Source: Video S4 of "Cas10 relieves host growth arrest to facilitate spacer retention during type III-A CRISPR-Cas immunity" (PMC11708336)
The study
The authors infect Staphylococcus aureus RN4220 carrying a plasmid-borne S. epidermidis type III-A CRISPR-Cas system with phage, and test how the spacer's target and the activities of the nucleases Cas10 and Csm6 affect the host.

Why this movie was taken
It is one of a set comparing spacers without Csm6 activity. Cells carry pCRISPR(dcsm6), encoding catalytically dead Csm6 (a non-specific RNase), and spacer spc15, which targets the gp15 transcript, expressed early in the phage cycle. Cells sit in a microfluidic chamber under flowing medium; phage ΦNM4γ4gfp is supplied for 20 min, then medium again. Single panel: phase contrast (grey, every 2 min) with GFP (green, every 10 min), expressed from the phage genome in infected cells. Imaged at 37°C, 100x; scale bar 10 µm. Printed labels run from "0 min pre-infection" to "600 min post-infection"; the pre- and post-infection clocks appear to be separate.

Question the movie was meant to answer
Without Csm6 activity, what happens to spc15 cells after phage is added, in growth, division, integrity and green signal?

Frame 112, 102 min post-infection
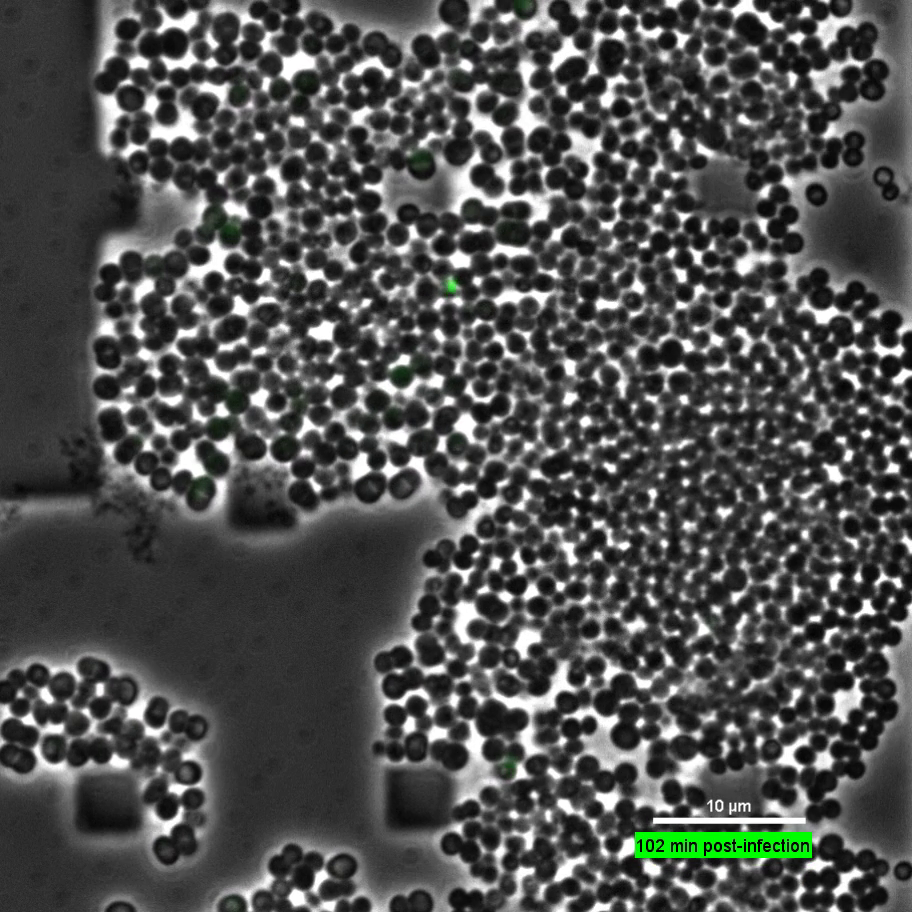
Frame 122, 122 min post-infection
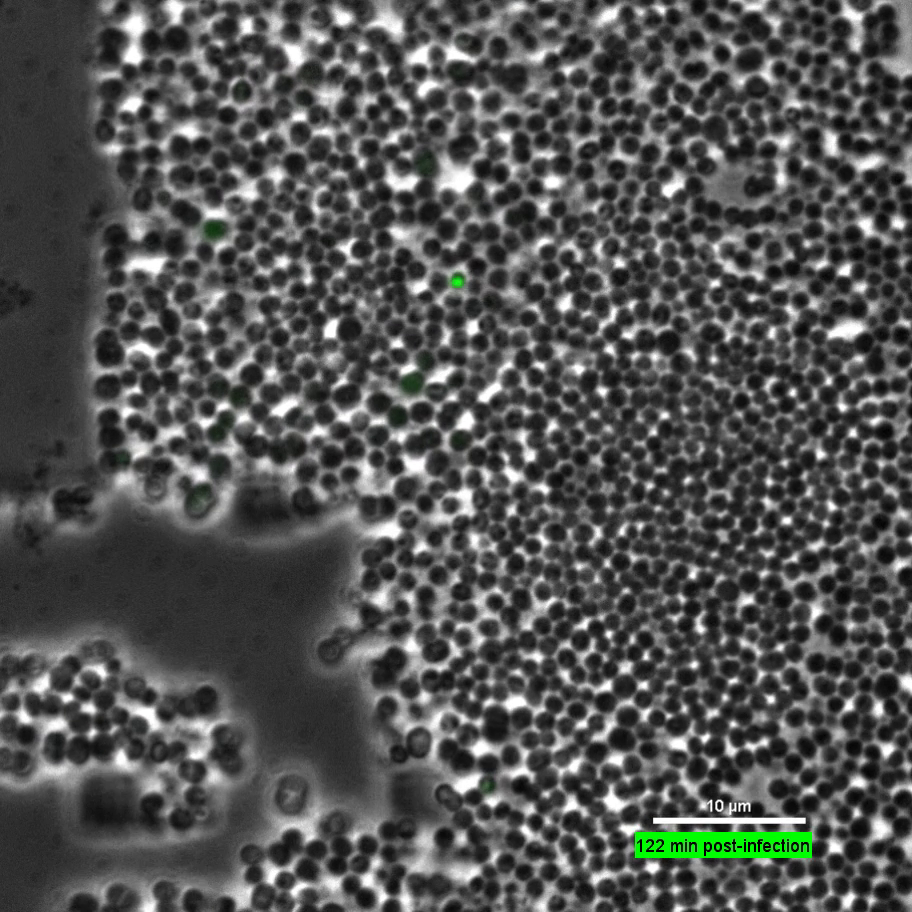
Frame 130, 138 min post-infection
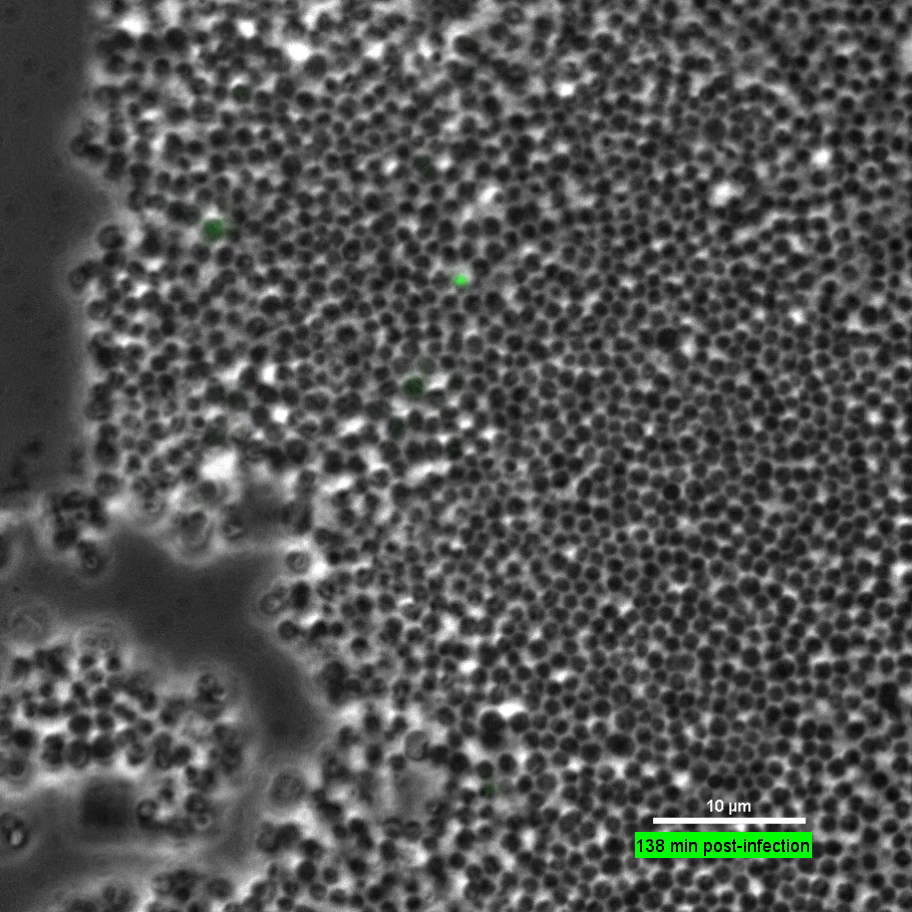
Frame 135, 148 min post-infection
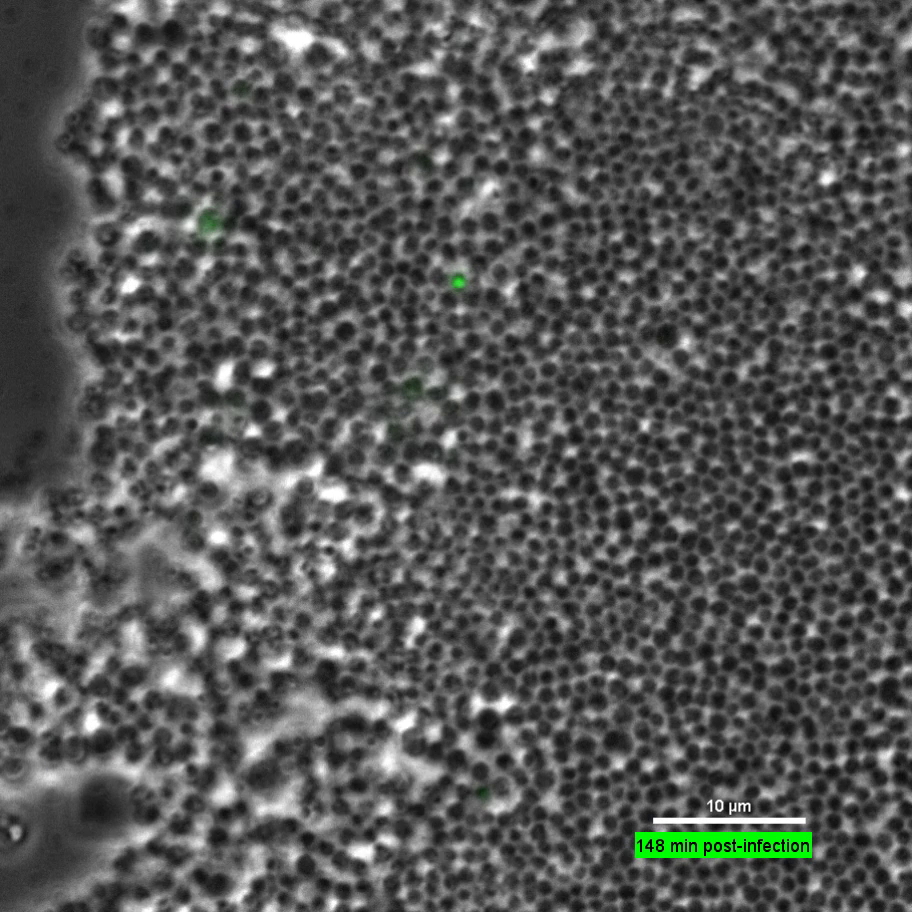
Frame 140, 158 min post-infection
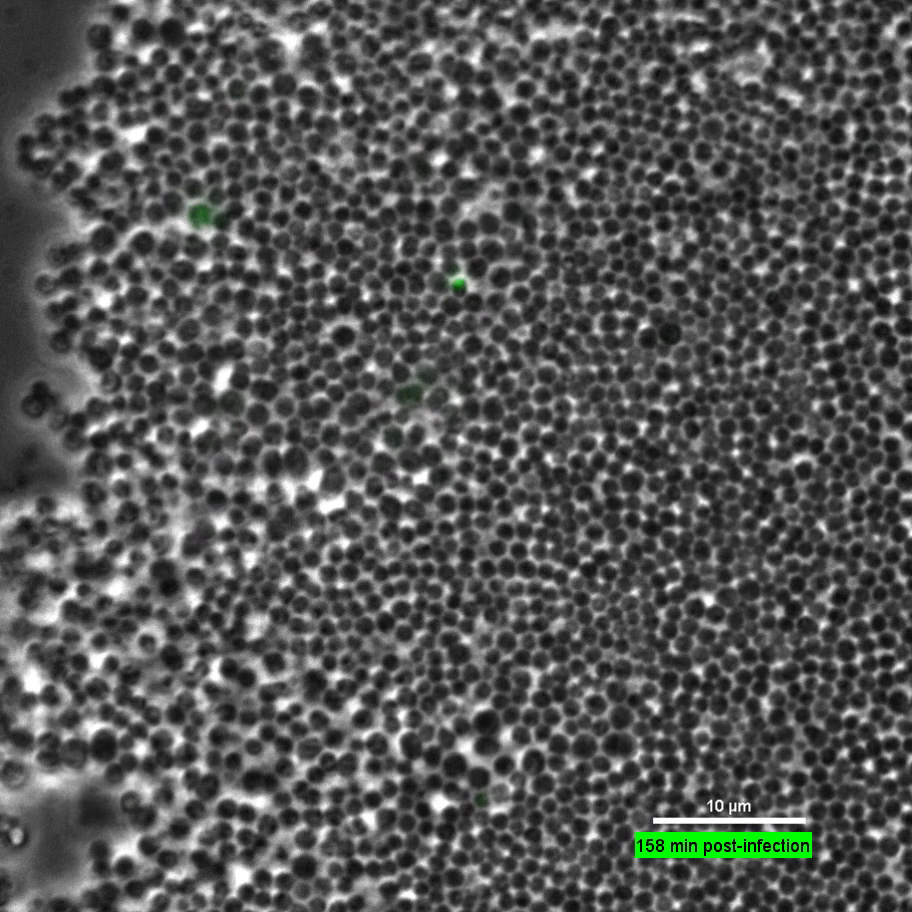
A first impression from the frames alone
An infected coccus enlarges, accumulates GFP for hours and neither divides nor bursts. Seen: a dim positive appears around 100 min post-infection, brightens to about 280 min, becomes clearly wider than the surrounding cocci with a phase-bright rim, and is still one body at 600 min. Its neighbours never light up. Known: GFP comes from the phage genome, and a productive infection normally ends in lysis. Inference: late or incomplete Cas10 action, collateral DNA damage or a stalled phage programme may leave the cell expressing phage genes but blocked in both division and lysis. This would be a third fate besides clearance and burst, and it would occur without Csm6 activity.

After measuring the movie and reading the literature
One infected cell swells without bursting
In a crowded chamber of bacteria that resisted a virus, one of three infected spots examined kept gaining a virus-encoded green marker for hours and grew to about twice its neighbours' width, with no bursting seen for as long as it could be followed clearly.

The tests that would explain this cell (viability, DNA and membrane stains, a phage-genome label, plaque release, matched mutants) are absent and cannot be run on these files. What follows is one cell, one of three green foci inspected.

With the early gp15 transcript targeted and Csm6 dead, the population grows and fills the chamber. One infected coccus differs. Followed from 102 min, its peak green rises about threefold and its integrated green about eightfold, the larger figure partly halo from overlying cells. Green plateaus between about 180 and 330 min, then halves. In the red channel, which carries phase but no GFP, it is one smooth round body about twice as wide as sharp neighbours at frames 221-271. GFP half-maximum area also grows, from 1.2 to about 2.2 µm2. An automatic diameter put it at twice the neighbour median but within their 95th percentile, so it does not by itself establish an outlier.

The first reading needs correction. Green appears by 40-60 min. Several touching cells also become dimly green before one remains bright, though their ancestry was not tracked. After about 460 min the cell blurs in the overgrown sheet and its outline is drawn out on one side, so one intact undivided body at 600 min is not shown. A compact second focus stays bright but small, so persistence and swelling are separable.

Giant green cells are unmistakable in one of five other movies, file 8, which Figure 2D matches to spc36 although its caption says spc47. Most green objects there are eventually lost (206 to 86). The same spacer with active Csm6 (S1) shows lasting green, but its largest green object is 1.34 µm against 2.23 here, so it does not clearly repeat the swelling. File 7 mostly lyses, which argues against a simple dependence on target position. Figure 1F prints a few enlarged green cells for spc36 with active Csm6, so the look is not limited to dead Csm6.

The best-supported account is partial interference: early phage genes stay on, division stops and lysis is delayed or fails. This is inference. The authors suggest that Cas10-complex activities can hinder the lytic cycle without Csm6, and Gp11 of the related phage PhiNM1 enlarges S. aureus by blocking division, though no counterpart was checked here. Collateral Cas10 damage, an escaper or defective phage, and overlap of cells remain open.

The source paper prints this kind of cell in Figures 1F and 2D; the passages read do not describe enlargement. What is left as new is the trace of one cell.

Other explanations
(1) Collateral Cas10 damage to host DNA, the first reader's idea: ~10%; untested. cas10HD spc15 (S7) lacks lasting green, but Csm6 is active there, so it decides nothing. (2) Target-escape, lysis-defective or otherwise defective phage: ~12%; fits one rare cell; no sequencing or plaque data. An escaper with normal lysis should burst. (3) Cell without functional CRISPR: ~5%; should light up by 48 min and lyse by 138 min, though one green remnant persists there. (4) Stacked daughters, doublet or defocus: ~8%; smooth single outline among sharp neighbours at frames 221-271 is against, the one-sided extension from 241 and LoG overlap with neighbours are for. (5) Dead, unlysed GFP-filled body: ~5% for the early period because green increases, quite possible after ~330 min when green falls.

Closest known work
Nearest: PMC11708336 (source, opened): prints the same kind of cell (Figs 1F, 2D) and reports GFP-positive arrested cells; does not describe or measure enlargement in the passages read. Left as new: only a description and trace of one such cell under spc15 dcsm6. PMC11237401 (opened, passages): PhiNM1 Gp11 blocks S. aureus division and enlarges cells on overexpression; no CRISPR, no single infected-cell fate. PMC10888962 (preprint, opened by word search; no match for enlarge, swollen, cell size, morphology). PMC11610955 (opened, passages): Cas10 DNase of a Lactobacillus system kills E. coli by indiscriminate cleavage; no phage, other system. PMC12409350 and PMC10714956 (abstracts only): growth delay/SOS despite CRISPR in Pseudomonas; T5 protein blocks E. coli FtsZ.

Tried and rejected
Automatic phase area: unstable, not used. LoG at frame 111 missed the target (15.6 px away). File 7/8 GFP diameters are inflated by glow, saturation and merged cells; trend only (file 8 median 2.03 µm at frame 91, 3.16 at 141, 1.44 at 361). Rising green background tested as the cause: the local background is only 1-2.5 units against a 75-109 unit peak, but halo scatter still inflates the integral. Display scaling differs between files, so GFP levels were not compared. Dropped from the first version: S1 as a repeat of swelling, and frequency graded by target position. S2, S3, S9 movies not opened (limit of 5).

